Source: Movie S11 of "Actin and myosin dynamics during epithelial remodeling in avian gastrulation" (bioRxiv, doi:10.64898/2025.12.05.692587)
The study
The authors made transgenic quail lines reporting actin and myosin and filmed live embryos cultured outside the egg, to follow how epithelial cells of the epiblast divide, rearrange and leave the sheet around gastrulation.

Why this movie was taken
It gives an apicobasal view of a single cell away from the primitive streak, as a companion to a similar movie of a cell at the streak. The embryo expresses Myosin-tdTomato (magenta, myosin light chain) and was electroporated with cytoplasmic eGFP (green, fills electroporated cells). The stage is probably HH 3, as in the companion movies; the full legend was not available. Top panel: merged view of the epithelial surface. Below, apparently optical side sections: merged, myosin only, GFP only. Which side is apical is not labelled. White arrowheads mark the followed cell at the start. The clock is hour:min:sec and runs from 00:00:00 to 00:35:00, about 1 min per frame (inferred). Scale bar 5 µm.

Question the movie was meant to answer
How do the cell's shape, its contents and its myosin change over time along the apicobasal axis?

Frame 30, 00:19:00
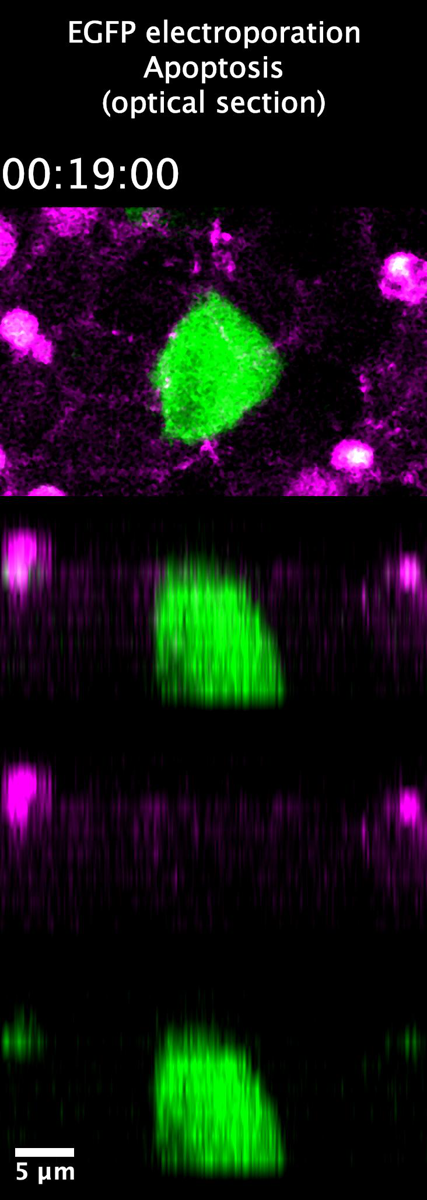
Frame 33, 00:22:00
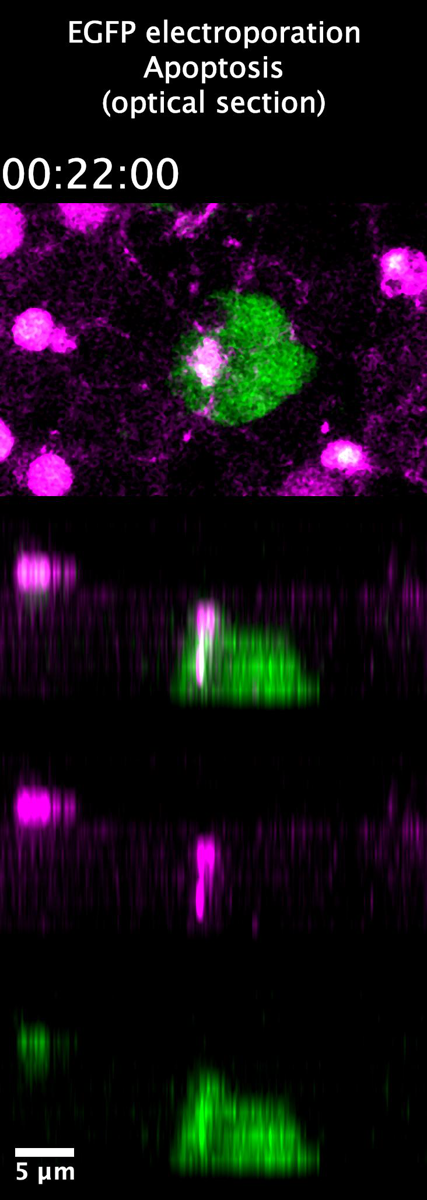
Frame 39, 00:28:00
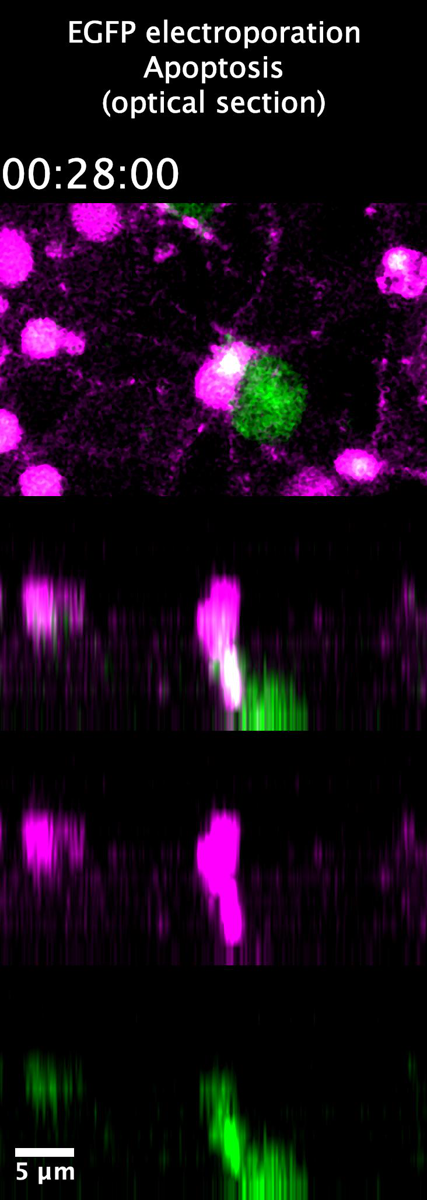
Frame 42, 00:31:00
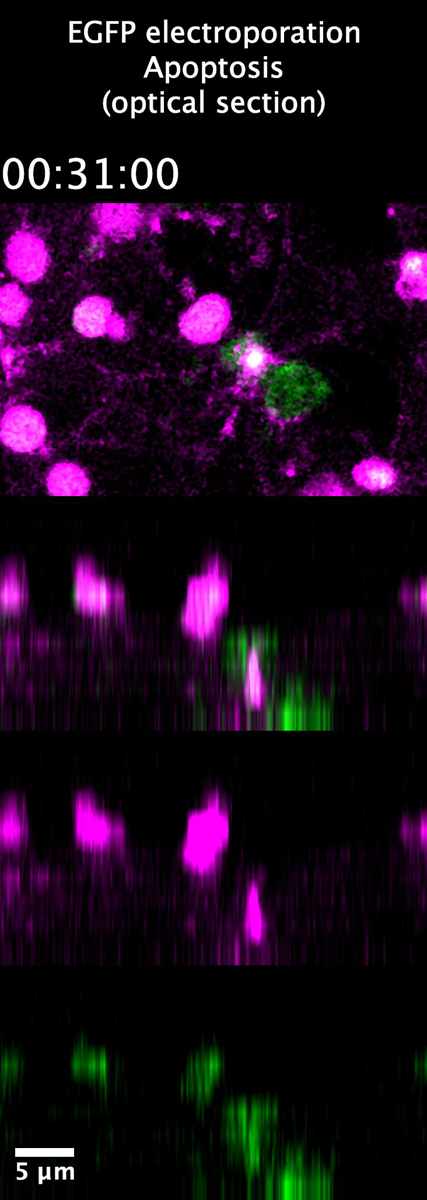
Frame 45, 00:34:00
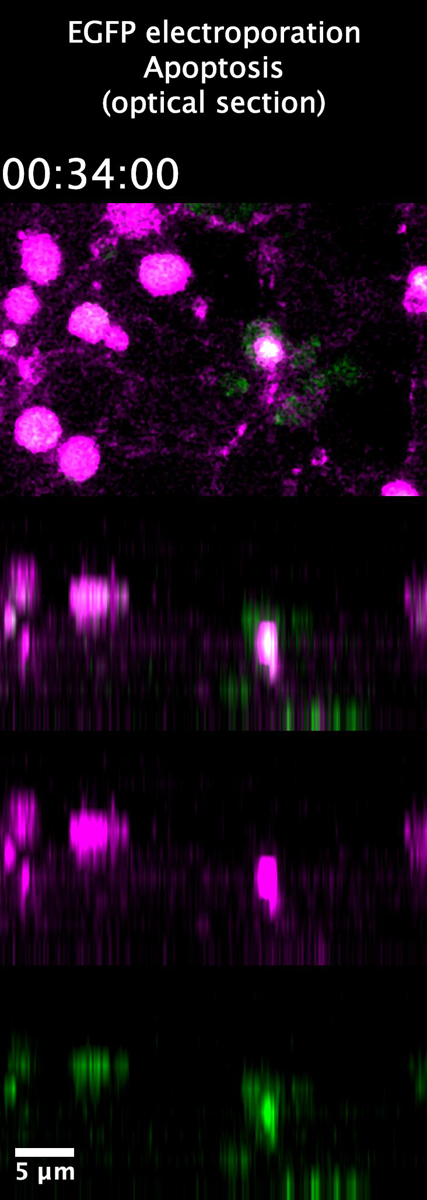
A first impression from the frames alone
Cytoplasm is divided to both sides of the constriction, so one cell may shed apical and basal pieces. Frames: eGFP splits into lobes around the focus from 23:00 to 25:00. From 29:00 a small lobe appears beside the focus, and by 31:00 eGFP caps its upper tip, level with the neighbours' junctions, while a separate body lies deep. Little myosin overlaps the upper part of the cap, so bleed-through is a poor explanation. Established: dying epithelial cells are usually classed as leaving apically or basally. Inference: this cell may be cut in two across the plane of the sheet, with each part having a different fate.

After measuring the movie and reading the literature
Dying epiblast cell leaves pieces above and below
As a dying cell in the quail embryo's surface layer collapses around a bright myosin spot, some of its contents stay in a cap at the outer surface and some go deep, which the paper already states and shows; in this one cell the two parts look separate only in the last two frames.

A cell that dies in an epithelium must leave without opening a hole, and is usually described as leaving through one face. The first reader saw, in one quail epiblast cell, cytoplasmic eGFP on both sides of a myosin constriction and suggested a cut across the plane of the sheet.

The tests that would prove a cut come first. There is no membrane label, the view is one slice, and the deep end is outside the stack. A threshold sweep finds the upper and deep eGFP joined in every frame from 33 to 44, which covers the reader's whole window. They come apart only in frames 45 and 46, at 5 of 5 and 4 of 5 thresholds. A stricter mask had split them from frame 43, so the earlier split depended on the mask.

The visible pattern is nevertheless real. The cell is compact until 20 min, then collapses onto a myosin focus and bulges into two or three lobes. In 6 of 6 frames from 41 to 46, myosin-poor eGFP caps the focus while other eGFP lies deep. Its green-to-magenta ratio is about 4-6, against 0.13-0.27 in debris, so it is not bleed-through. It lies level with, or about one optical step above, the neighbours' apical edge, and is not seen leaving. When it forms is uncertain: a debris body hides the place at 27-29 min, and some myosin-poor green above the focus centre is present from 22 min.

The source paper reports this and cites this movie: eGFP+ debris is 'expelled both apically and basally'. Supplementary Figure 3D shows a second cell in side view, making 2 of 2 apoptotic cells with depth views. Movie S9, the cell of Supplementary Figure 3C, breaks into many bodies, so a clean cut in two is too simple. The paper's caspase evidence comes from other embryos; this cell's own death pathway, the role of the plaque as the cutter, and different fates of the pieces are untested here.

The ingression comparison is not a clean negative. In S10 the cell narrows and leaves basally, but a small apical green spot remains, above the bleed-through ratio in 12 of 12 frames. Debris or the bright neighbour may explain it.

The nearest other paper opened describes vSrc zebrafish cells splitting into apical and basal parts by a mitosis-linked ring. Verdict: a real observation whose meaning is already the authors' stated conclusion; this movie alone supports two-sided contents, and separation only at its very end, in one cell.

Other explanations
1. Bleed-through of tdTomato: about 3% for the cap (ratio ~4-6 against 0.13-0.27 in debris); likely for faint green in passing debris.
2. A foreign floating fragment: about 7%. A body passes in frames 38-41 and moves off, but it is myosin-rich and the cap stays with the focus. It does hide the site when the cap would form.
3. One continuous body: FAVOURED through frame 44 (joined at 5 of 5 thresholds), so about 70% for frames 41-44; about 25% for frames 45-46, where a link outside the slice or below detection remains possible.
4. Attached apical bleb rather than a shed piece: not distinguishable without a membrane label.
5. Drift: the apical band moves several z steps. It spoils the apparent timing of the cap, but not its place relative to neighbours.
6. Clean cut in two: disfavoured; 2 further cells show several fragments (Supp Fig 3C and 3D).

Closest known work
Source preprint 10.64898/2025.12.05.692587 (opened): same claim, citing this movie. Nothing of the main claim is left as new.
PMC6224566 (opened in passages), nearest other paper: vSrc zebrafish enveloping-layer cells split into apical and basal parts by a pseudo-cytokinetic ring. Same: one epithelial cell released on both sides. Different: oncogenic, mitosis-linked, not caused by cell death.
PMC5653239 (opened in passages): chick neurons shed the apical tip by actomyosin-mediated abscission. Different: live delaminating cells. Relevant to the S10 spot.
PMC6658619 (abstract opening only): apicobasal myosin tether in dying Drosophila leg cells; no two-sided shedding in the part read.
PMC10482390 (abstract opening only): Xenopus multiciliated cells leave apically or basally by separate mechanisms.

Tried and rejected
Bleed-through: rejected for the cap. Splices: none. Late cap onset: withdrawn after the focus-centred count. Separation from frame 43: withdrawn as mask-dependent; only frames 45-46 hold. Automatic fragment counts in S9 stayed at 3-9, were already 3-4 before the collapse, and included a neighbouring cell, so they do not demonstrate fragmentation; that rests on the images. Cap/deep share: not a volume. Could not be run: membrane continuity, photobleaching, full-depth volume, caspase state of this cell, fate of the pieces. Seven literature searches, titles and abstracts only, gave no earlier avian epiblast example.

